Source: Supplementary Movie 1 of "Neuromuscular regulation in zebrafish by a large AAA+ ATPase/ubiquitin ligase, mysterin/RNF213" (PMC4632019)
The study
The authors inject antisense morpholinos (MOs) into fertilized zebrafish eggs to block splicing of mysterin-α, which encodes a large protein with AAA+ ATPase and RING finger ubiquitin ligase domains. They then examine motor behaviour, motoneurons, muscle and blood vessels.

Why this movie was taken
It is the control in a touch-evoked motor response assay; companion movies show larvae given a low or high dose of the mysterin-α MO. Here the animals received 5.1 ng of control MO, matching the high dose. Chorions were removed by hand at 1 day post-fertilization, and larvae were filmed at 60 hours post-fertilization while being given a tactile stimulus. Single greyscale view, with no fluorescent marker described. The file has 95 frames of 640 by 480 pixels; no clock or scale bar is visible in the frames supplied, and the frame interval is not stated. The touching tool is not described, and it is not stated whether the file holds one trial or several.

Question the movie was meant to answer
How does a control-injected larva respond to touch, and with what movement and timing?

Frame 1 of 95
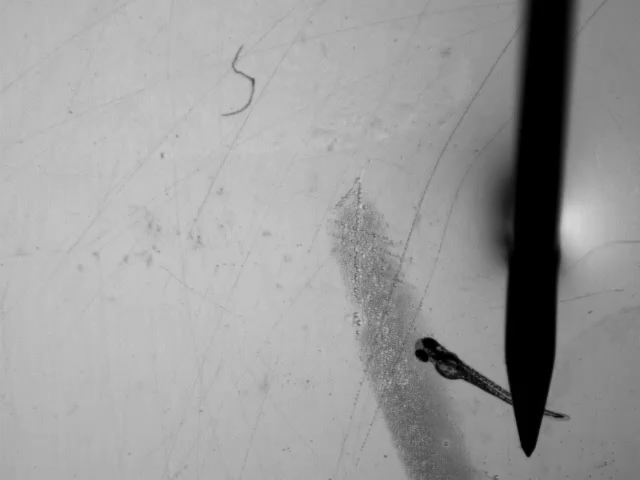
This is a reflex circuit in a whole animal, a 60-hour zebrafish larva freed from its chorion. In zebrafish of this age, touch on the trunk or tail excites mainly Rohon-Beard sensory neurons, whereas trigeminal neurons serve the head. These drive spinal interneurons and hindbrain reticulospinal cells, including the Mauthner pair, which recruit motoneurons. Acetylcholine released at the neuromuscular junctions then contracts the segmental trunk muscle. Commissural inhibition keeps the two sides from contracting together, so a touch typically gives a fast body bend followed by alternating tail beats that carry the fish away.

The assay tests this whole chain at once, so a failure could lie in sensation, central circuitry, motoneurons or muscle. Because this larva received control MO at the high dose, it shows what injection and morpholino load alone leave intact.

For now the larva is at rest or between movements: its axis is nearly straight from the pigmented eyes, past the yolk, to the tail tip, with no bend of one-sided contraction. The pointed probe already crosses the posterior tail, but this overhead projection cannot show whether it presses on the skin or hangs above it. Either the stimulus has not landed, or the response has not yet begun.

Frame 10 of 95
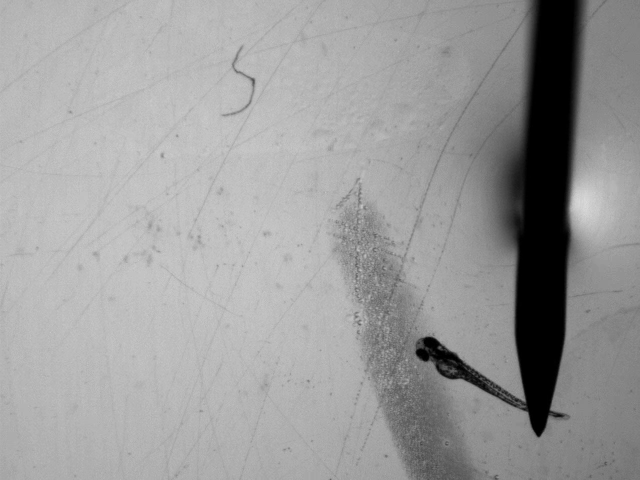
The larva stays at rest: its head, yolk and tail tip keep the same place and its trunk stays straight, so no visible contraction has begun on either side. Meanwhile the probe draws back and shifts toward the tail tip, until its point lies just past the tail. The thin, flexible tail is neither dragged nor bent as the probe slides across it, which favours a probe still above the skin, though a very light contact cannot be excluded. Most likely the Rohon-Beard endings in the tail skin have not yet been driven past threshold, so this stillness should not be read as a failed reflex.

It also gives a baseline. In zebrafish, the spontaneous coiling of the first day has largely faded by this age, and larvae lie still for long stretches between swims. A sudden bend soon after contact would therefore be easier to attribute to touch.

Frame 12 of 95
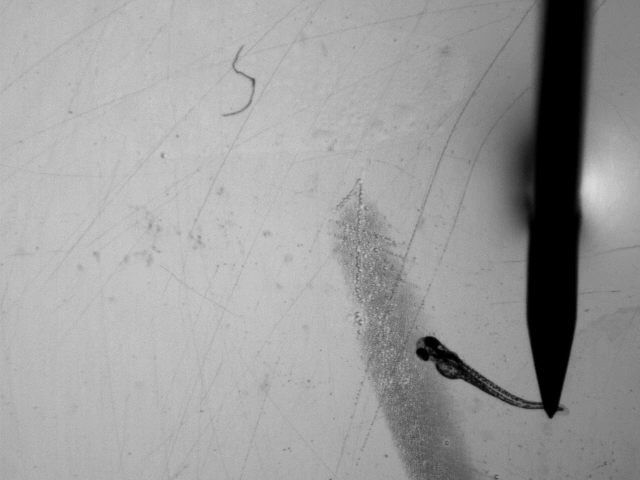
The probe has now very probably engaged the tail, so the skin endings of the Rohon-Beard neurons are probably being stretched and pressed. At frame 11 the tail still lies on its resting line; within the next single frame the hind trunk and tail curve in the direction the probe is drawn, and the tail tip lifts with it, crossing under or against the probe's point, while the head and yolk stay where they were.

This looks more like a flexible tail being pushed than like a muscle-driven response. A strong touch-evoked bend in zebrafish usually recruits much of one side of the trunk and swings the head too, whereas here the curve is confined to the part near the probe. The beginning of a weak tail contraction cannot be ruled out, since neither firing nor muscle tension is visible. Light contact may have begun earlier without moving the tail, but this is the first displacement of the skin that can be seen. The reflex therefore probably has its stimulus, but motor output is not yet clearly visible.

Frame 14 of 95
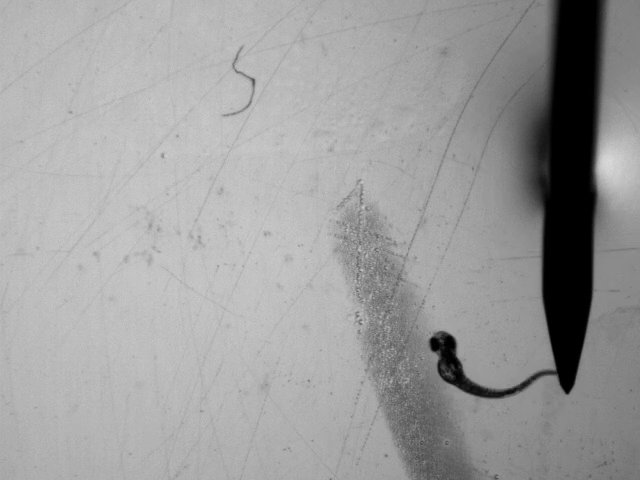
The control larva is now responding: its trunk muscle has contracted strongly on one side. Its head and yolk, still through frame 13 while only the tail and hind trunk shifted with the probe, swing within a single frame toward the side to which the tail was pushed. The front trunk arches far from the contact point, and a pull on the tail would tend to straighten it, so motoneurons are very probably driving this bend. The larva also seems to roll, its eyes becoming more symmetrical and its yolk lining up behind the head.

Touch signals have therefore probably travelled from the tail to rostral segments. Reticulospinal neurons may carry them, but an intraspinal route is also plausible: in younger zebrafish, stimulating several Rohon-Beard neurons drives turning through spinal circuits (PMC4904276). The hind tail curves the opposite way, giving an S shape. This could be a bend travelling tailward, contraction of opposite sides at different levels, or the probe restraining the tail.

The head swings two frames after the tail is first seen to move, or roughly 10 ms if each frame is about 5 ms, as the paper's stated timing for this response implies. True latency could be longer, because lighter contact may have come earlier.

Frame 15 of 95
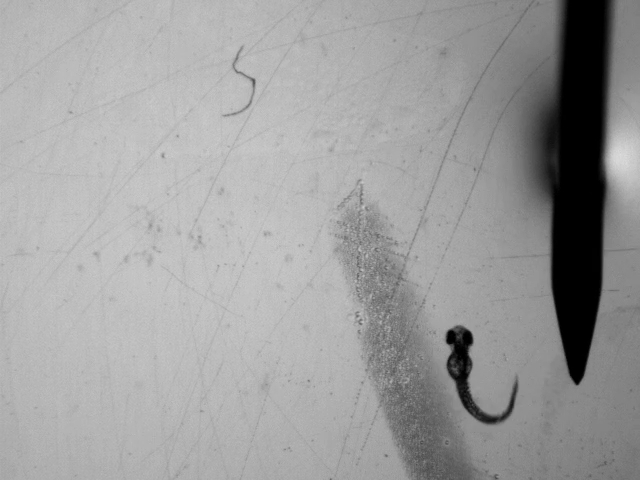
The control larva has deepened its one-sided contraction into a near-U-shaped bend running to the tail tip, so that the tip points almost the same way as the head. Its tail is now clear of the probe and has swung round to the concave side. The reversed hind curve has gone within one frame, which argues against sustained opposite-side contraction. Tailward spread of the bend or release from the probe fits better, perhaps both.

The sharpest curvature has moved from the front trunk into the tail, so motoneurons on one side are probably recruited progressively tailward while commissural inhibition quiets the other. Passive lag and water drag could add to this.

The roll is also complete: both eyes flank the head evenly. Larvae this age, without an inflated swim bladder, often rest on their sides, so this is probably righting, by vestibular reflex or muscle torque. The head and yolk have turned but travelled little, as expected of an initial bend before propulsion.

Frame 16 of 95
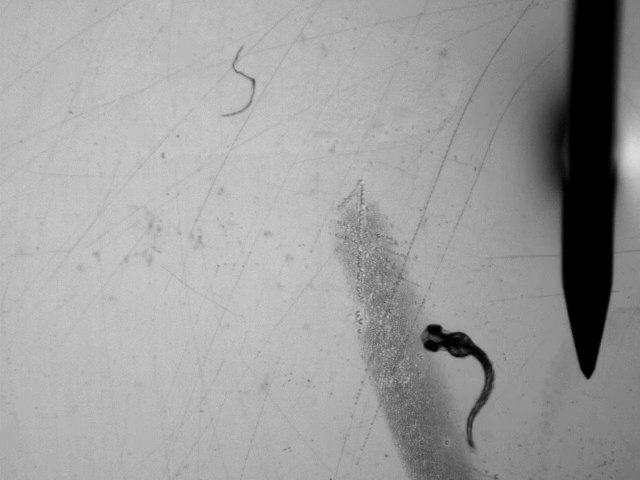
The control larva has switched sides: the trunk muscle opposite the first bend is now contracting, turning an initial coil into a counterbend. Within one frame the trunk behind the yolk curves the other way, and the head swings by nearly a quarter turn to point away from the probe. The probe is well clear of the body, so the larva's own muscle must drive this reversal.

The strongest counterbend lies in the front and middle trunk, while the hind tail still curls the opposite way. That fits a new bend travelling tailward behind the fading first one, although water drag on the thin tail could also leave it lagging. Commissural inhibition has probably let the second side's motoneurons fire as the first side's fall silent.

The yolk has shifted only modestly, so this is still mostly turning. At about 5 ms per frame, inferred from the paper's stated response time, no whole beat should be hidden between frames, since zebrafish larvae swim at 20 to 80 Hz (PMC8492062).

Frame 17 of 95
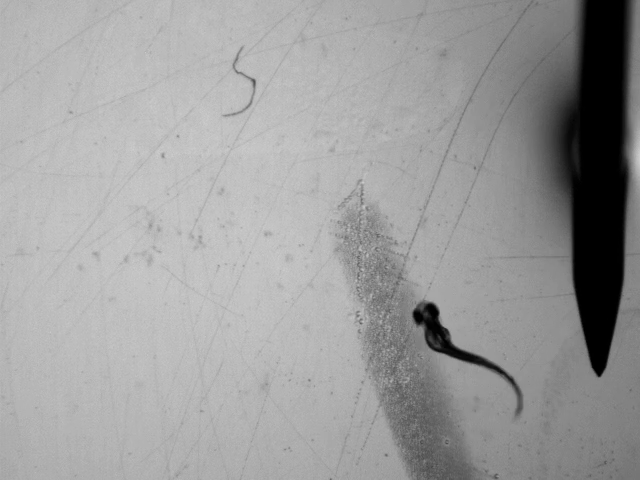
The control larva is now swimming, with contraction alternating along its body. A new bend has formed just behind the yolk, on the same side as the first coil, while the hind tail curves the opposite way, as the front and middle trunk did one frame ago. This S shape supports tailward travel of the counterbend, with motoneurons on the first side already firing again in front segments as it passes. Drag on the thin tail may add to the lag.

The head yaws toward the new bend as the tail sweeps sideways, its tip blurred by speed. The yolk moves by about a ninth of a body length, so thrust is just beginning to carry the larva. The eyes look less evenly spaced, suggesting a slight roll and upright posture not yet steady.

The probe stays clear of the body, so spinal rhythm circuits are probably sustaining the beat without further touch.

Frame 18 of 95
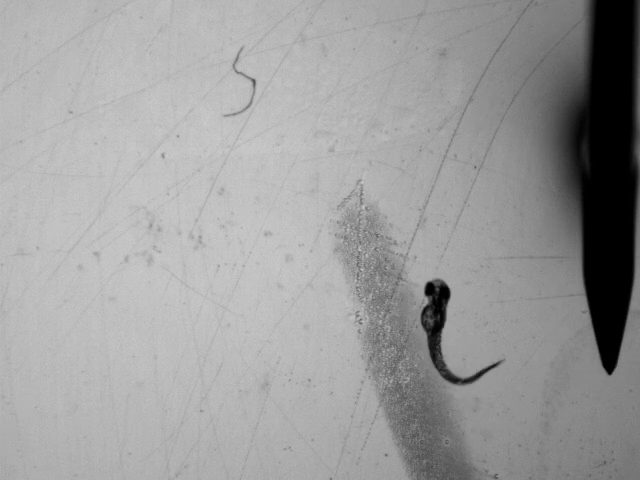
The control larva is completing another tail beat, and its swimming is producing travel. The bend that lay just behind the yolk has moved into the hind trunk and tail on the same side, while the opposite hind curve has disappeared and the front trunk has nearly straightened. This strengthens the case for tailward-travelling waves, with rostral motoneurons probably falling silent as caudal ones on that side fire, although drag may still delay the thin tail. The deep bend to this side returns three frames after the first coil, the first sign of a cycle length.

The tail tip sweeps through more than a quarter turn, and the head yaws toward the concave side. The sharper outline suggests the tail is slowing near the end of its stroke. Head and yolk advance by roughly an eighth of a body length, only slightly more than in the previous interval, so muscle force is yielding steady thrust rather than a sudden surge. The yolk bulges to one side of the axis, showing that the body is still rolled and balance lags behind propulsion.

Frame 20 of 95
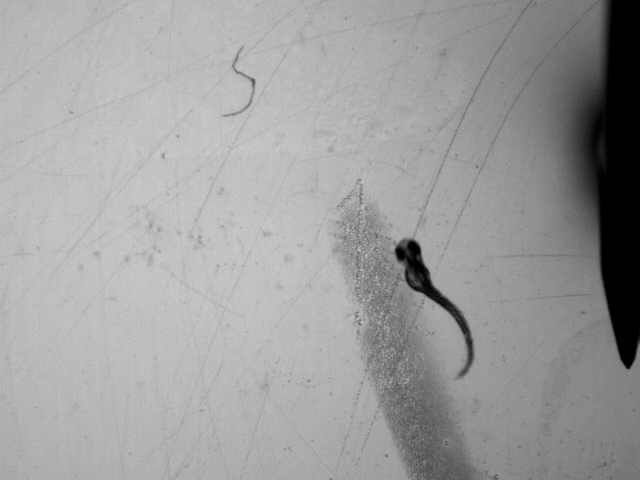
The control larva completes a half-cycle on the opposite side, so its trunk muscle now alternates in a repeating pattern. At frame 19 the front and middle trunk curve away from the side of the previous tail bend, whose remnant persists only in the hind tail. By frame 20 this new bend has moved into the hind trunk and tail, while a shallow opposite curve begins behind the yolk.

The repeat fits tailward waves of motoneuron firing, with commissural inhibition probably separating the sides. These two postures echo frames 16 and 17, so the cycle takes about three frames, or roughly 15 ms on the timing inferred from the paper, too short for whole hidden beats between frames.

The head swings sharply toward the new bend, then partly back, so much of the yaw is recoil while the larva keeps moving away from the probe. The yolk advances by roughly a third of a body length over two frames, so travel is sustained. The probe is drawing away, which further supports a centrally maintained rhythm. The off-axis yolk shows that some roll persists.

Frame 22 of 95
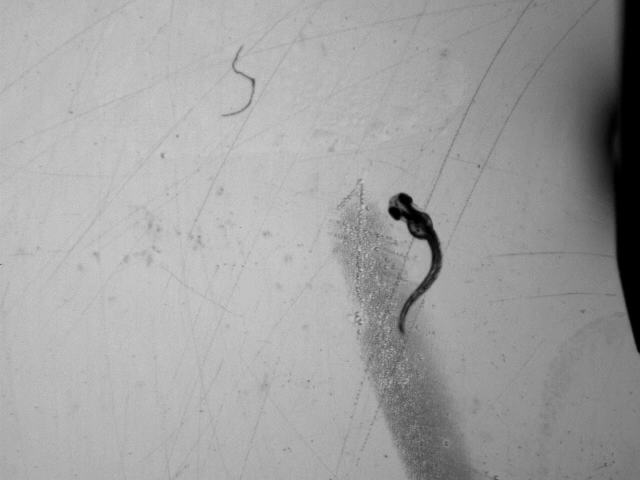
The control larva is still swimming: its trunk muscle has changed sides again and a fresh bend is following. By frame 21 the shallow curve behind the yolk has become a sharp bend in the hind trunk and tail, opposite to the tail bend at frame 20. By frame 22 the front and middle trunk curve the other way, leaving that bend only in the hind tail.

These last two postures resemble those at frames 18 and 19, so the cycle again repeats every three frames. That supports a regular spinal rhythm with tailward-delayed motoneuron firing. At the inferred 5 ms or so per frame it runs near 65 Hz, within the 20 to 80 Hz range of zebrafish larvae (PMC8492062).

The yolk advances by about a ninth of a body length per frame here, less than in the previous two frames, but speed rises and falls within each beat; over the whole cycle from frames 18 to 21 the front body averages about a seventh per frame. The head yaws first one way and then more strongly the other, while the yolk's path stays fairly straight, suggesting recoil rather than steering. The yolk remains off-axis, so some roll persists.

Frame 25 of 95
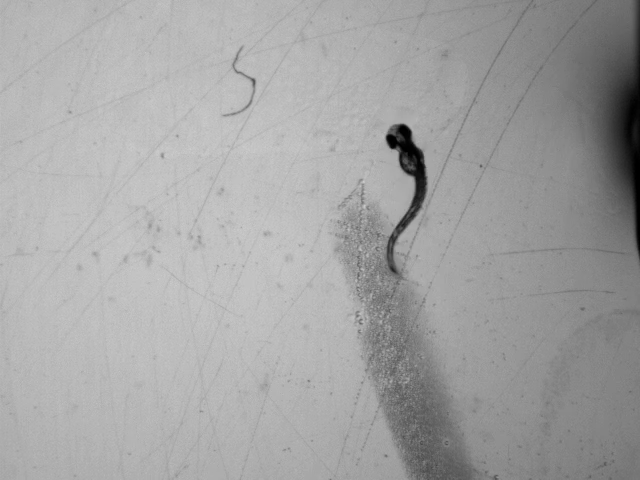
The control larva sustains its swimming through another full cycle. At frame 23 the bend in its front and middle trunk has reached the tail; at frame 24 the opposite side bends the hind trunk sharply; by frame 25 the front trunk has switched back, with that bend left only in the hind tail, nearly matching frame 22.

The three-frame repeat shows that spinal circuits are still generating a regular rhythm, near 65 Hz on the timing inferred from the paper. The yolk advances about two-fifths of a body length per repeat, a plausible distance for one tail beat in fish larvae, which also argues that each repeat is a single beat.

Travel per cycle is unchanged from the one before, and the tail bends stay deep though shallower than the first coil, so neither muscle contraction nor neuromuscular transmission shows obvious failure. The eyes flank the head evenly at frame 23, but the yolk is off-axis again at 24 and 25, so the body probably rocks as it swims rather than holding one fixed roll.

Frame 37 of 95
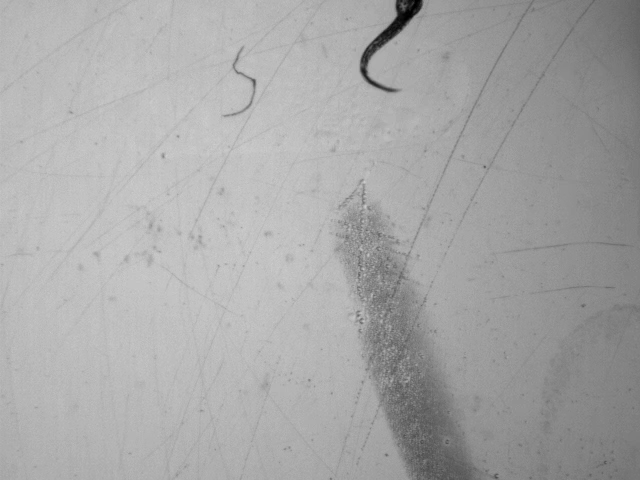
The control larva keeps swimming away from the touch but slows down. Its front body advances about an eighth of a body length per frame at first and nearer a twelfth over frames 28 to 32. The tail still bends deeply, so loss of muscle force looks an unlikely cause. Bends to one side now peak about every four frames, near frames 24, 28, 32 and 36, instead of every three, with opposite bends between them. On the timing inferred from the paper, the beat falls from about 65 to 50 Hz. Excitatory drive to the spinal rhythm circuits is probably declining.

Balance improves: from frames 27 to 33 the eyes flank the head fairly evenly with the yolk nearly in line behind, so the earlier rocking has lessened, probably through vestibular correction or steadier thrust.

The withdrawing probe leaves view while beating continues, supporting a self-sustained rhythm. The path stays fairly straight until the head reaches the edge of the field, but at frames 35 to 37 the yolk and front trunk slant more strongly to one side than in earlier beats, which may be a large yaw or the start of a turn. The tail is still strongly curved, so the end of the bout has not been seen.

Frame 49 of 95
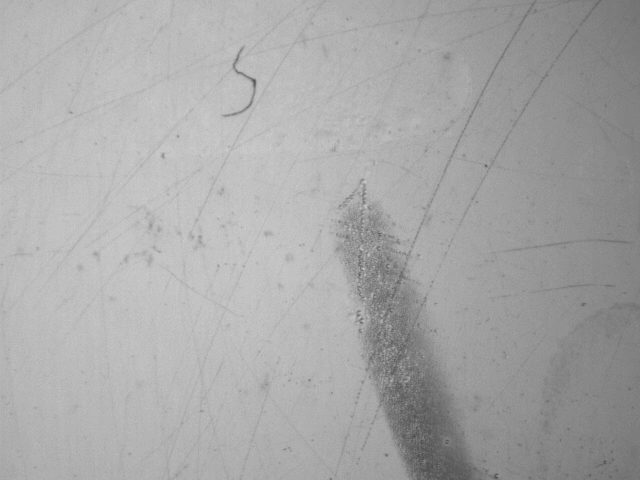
The control larva swims out of view, so its spinal rhythm and trunk muscle have sustained the escape for roughly 30 frames since the first bend, without renewed touch. The tail is still beating as it leaves: it is swept to one side at frame 37, to the other at 38 and 39, back across at 40, and over again at 41 and 42. The return stroke at frame 40 follows the previous one by three to four frames, so the rhythm goes on at about the same rate up to the edge and shows no sign of stopping. The last visible stretch of tail, at frame 43, hangs nearly in line with the exit path, displaced in the direction in which the front trunk had slanted. That could mean the larva is turning, but too little of the body shows to tell.

From frame 44 the field is empty. The paper puts the exit within 150 ms, so these 30 frames last about 5 ms each. Leaving the field shows displacement, not the end of motor activity, so bout duration has only a lower limit. High-dose control MO injection has left touch sensing, central circuits, neuromuscular transmission and muscle sufficiently intact for this larva to mount a vigorous escape.

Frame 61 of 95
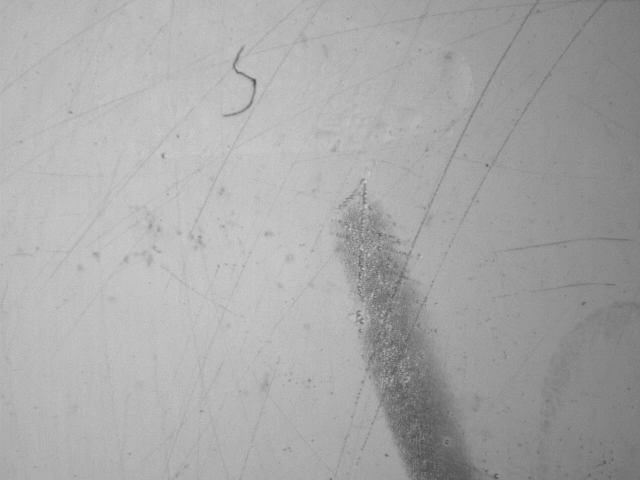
The control larva stays out of view, so its motor state over this interval is unknown: the field is empty from frame 49 to 61, with no head, yolk or tail re-entering and no probe returning. It has not circled back through the filmed area, which fits the fairly straight escape path seen earlier. It could still be beating its tail, gliding or lying at rest beyond the field. This interval probably lasts only about 60 ms, whereas swim episodes at 2 to 3 days can last a second or more (PMC8492062, PMC7029186), so continued swimming is quite possible.

The absence therefore adds nothing about when spinal rhythm circuits stop firing, and the bout's duration keeps only its lower limit. It does support real displacement rather than a brief twitch or coil in place, which is the behavioural outcome the control needs to show. No second stimulus or trial has appeared so far.

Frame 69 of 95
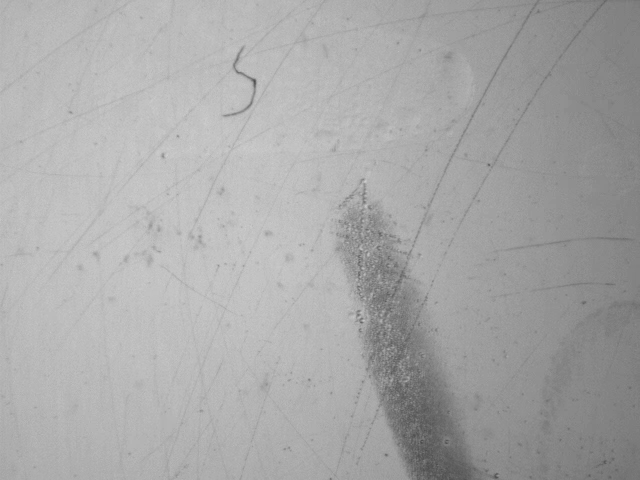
The larva remains out of view, and nothing in the field shows its motor state: no head, yolk or tail re-enters from frame 61 to 69, and no probe returns to give a second touch. The field has now been empty for about 26 frames, almost as long as the visible response from first bend to exit, but probably only a little over a tenth of a second. The escape therefore still reads as a displacement with no return seen, although the larva could be swimming, gliding or resting just beyond the edge.

The stillness here belongs to the empty dish and should not be read as the spinal rhythm circuits falling silent. Neither the end of the bout nor any recovery of responsiveness to touch can be judged from this interval.

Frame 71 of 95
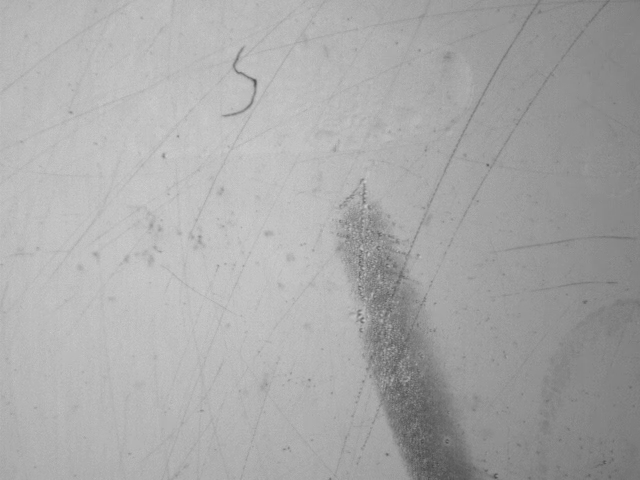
The control larva does not reappear: no head, yolk or tail enters the field in frames 69 to 71, and no probe arrives to touch it again. The dish marks shift very slightly, not on one side only but in several parts of the field, probably because a ripple on the water surface is refracting the view. Since such a ripple could come from the withdrawn probe, the larva or the dish itself, this is not evidence that the larva is still swimming.

Nothing new can be said about its spinal rhythm or muscle, and the escape still reads as a displacement whose end was not filmed.

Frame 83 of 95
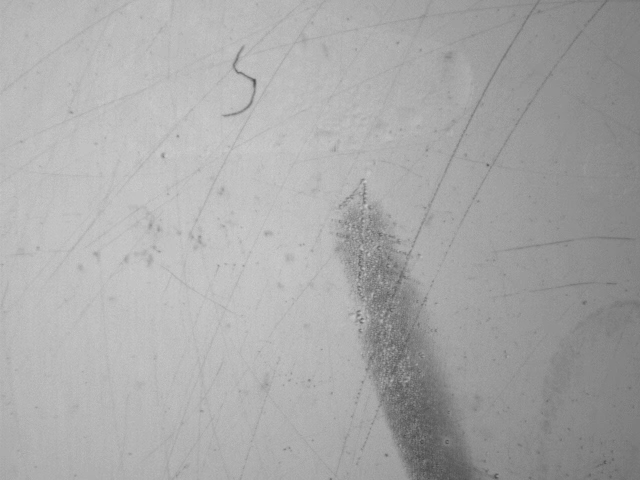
The control larva stays out of view: no part of it re-enters from frame 71 to 83, and no probe returns to deliver another touch. The field has now been empty for about 40 frames, longer than the roughly 30 frames from first bend to exit, so the single tail touch displaced the larva for longer than its visible response lasted.

Whether its spinal rhythm circuits are still driving the trunk muscle or have fallen silent cannot be seen. Only about 0.2 s has probably passed since the exit, and at 2 to 3 days zebrafish swim in infrequent but long bursts of about a second or more (PMC8492062, PMC7029186), so it may well still be swimming beyond the field, but that is a guess from other work. The movie's evidence on touch sensing and motor output still ends with the exit, and it comes from one larva in one visible trial.

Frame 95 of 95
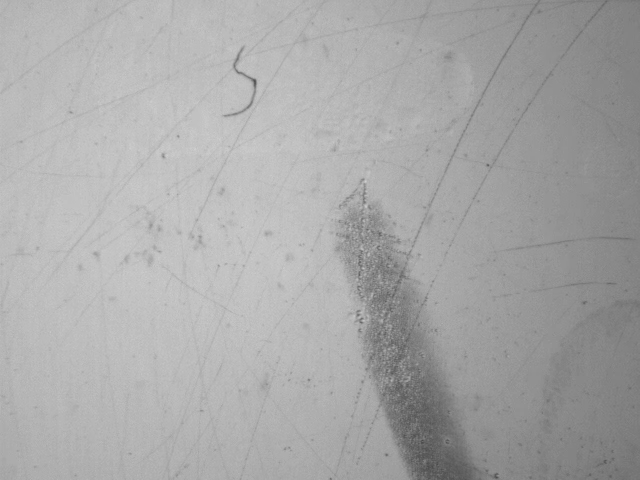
The control larva never returns: no part of it enters the field through the last frame, and no probe arrives, so the movie holds one visible touch and one escape. The field has been empty for about 50 frames, and the end of the bout was not filmed. Whether the larva's spinal rhythm circuits have fallen silent therefore remains unknown.

The control's answer lies in what came before. Two frames after its tail was visibly deflected, this larva made a strong one-sided bend, then a counterbend, then alternating tail beats that carried it out of view over roughly 30 frames. The paper gives this exit as within 150 ms, or about 5 ms per frame, which puts the first bend roughly 10 ms after visible deflection and the beat at about 65 Hz, slowing to about 50 Hz. Its touch neurons, central circuits, motoneurons and trunk muscle must therefore work together well enough for a sustained escape despite the high MO load; the hindbrain's share cannot be separated from that of the spinal cord. A weaker response at the same mysterin-α MO dose would be hard to blame on injection alone, although one larva cannot show how variable controls are, and the exact moment of contact remains uncertain.

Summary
Touch on a zebrafish larva's tail normally excites Rohon-Beard neurons, which drive spinal and often hindbrain circuits. Motoneurons then contract the trunk muscle, while commissural inhibition helps the two sides alternate. Only the resulting movement is visible here.

The control larva lies still and straight through frame 11. The probe visibly deflects its tail at frame 12. At frame 14 the trunk bends strongly to one side, and by frame 15 the body is nearly U-shaped and the larva has rolled upright. A counterbend at frame 16 turns the head away from the probe. From frame 17 the bends alternate and travel tailward, as expected if motoneurons fire from front to back. The beat repeats every three frames up to frame 24 and about every four afterwards. The larva moves about a seventh of a body length per frame averaged over the beats from frames 18 to 24, then slows to about a twelfth by frames 28–32 while its tail still bends deeply. The tail keeps swinging from side to side as the larva leaves, last seen at frame 43. The field is empty from frame 44 to 95, so the end of the bout was not filmed.

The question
The movie answers the question clearly for movement and approximately for timing. The control larva responds to what is very probably a single tail touch with a strong one-sided bend (frames 14–15), a counterbend (16), then sustained alternating swimming out of view (17–43). The first bend follows visible tail deflection by two frames, and the visible response lasts about 30 frames. The paper's legend puts the exit within 150 ms, which implies about 5 ms per frame. On that basis the first bend comes roughly 10 ms after visible deflection, and the tail beats at about 65 Hz, slowing to about 50 Hz, within the 20–80 Hz reported for larval zebrafish (PMC8492062). These values rest on the legend, since the movie has no clock. Earlier light contact is possible, and bout duration has only a lower limit: at 2–3 days swim bursts can last a second or more (PMC8492062, PMC7029186). High-dose control MO left this larva's touch-to-muscle pathway working, but one larva cannot show variability.

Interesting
1. The larva slows while its tail still bends deeply, and the beat cycle lengthens from three frames to about four. Excitatory drive to spinal rhythm circuits may be falling without failing muscle force. Confidence is high for slowing and moderate for the longer cycle, because three or four frames per beat resolve it coarsely; it is low for the cause. Faster video and motor nerve recordings in paralysed larvae would test this.

2. The larva rolls upright during the first bend, rocks while swimming, then steadies by frames 27–33. Vestibular correction may be engaged during escape, or the bending and thrust may stabilise the body passively. Confidence is moderate for the roll and low for its cause. Side-view filming and larvae lacking utricular otoliths would help separate these.

3. The first bend arches the front trunk, far from the touched tail, toward the side to which the tail was pushed. Reticulospinal neurons may be recruited, but an intraspinal route is possible: in younger zebrafish, stimulating several Rohon-Beard neurons drives turning through spinal circuits (PMC4904276). Confidence is low from one trial. Repeated left and right touches, with calcium imaging or Mauthner-cell ablation, would test direction and route.

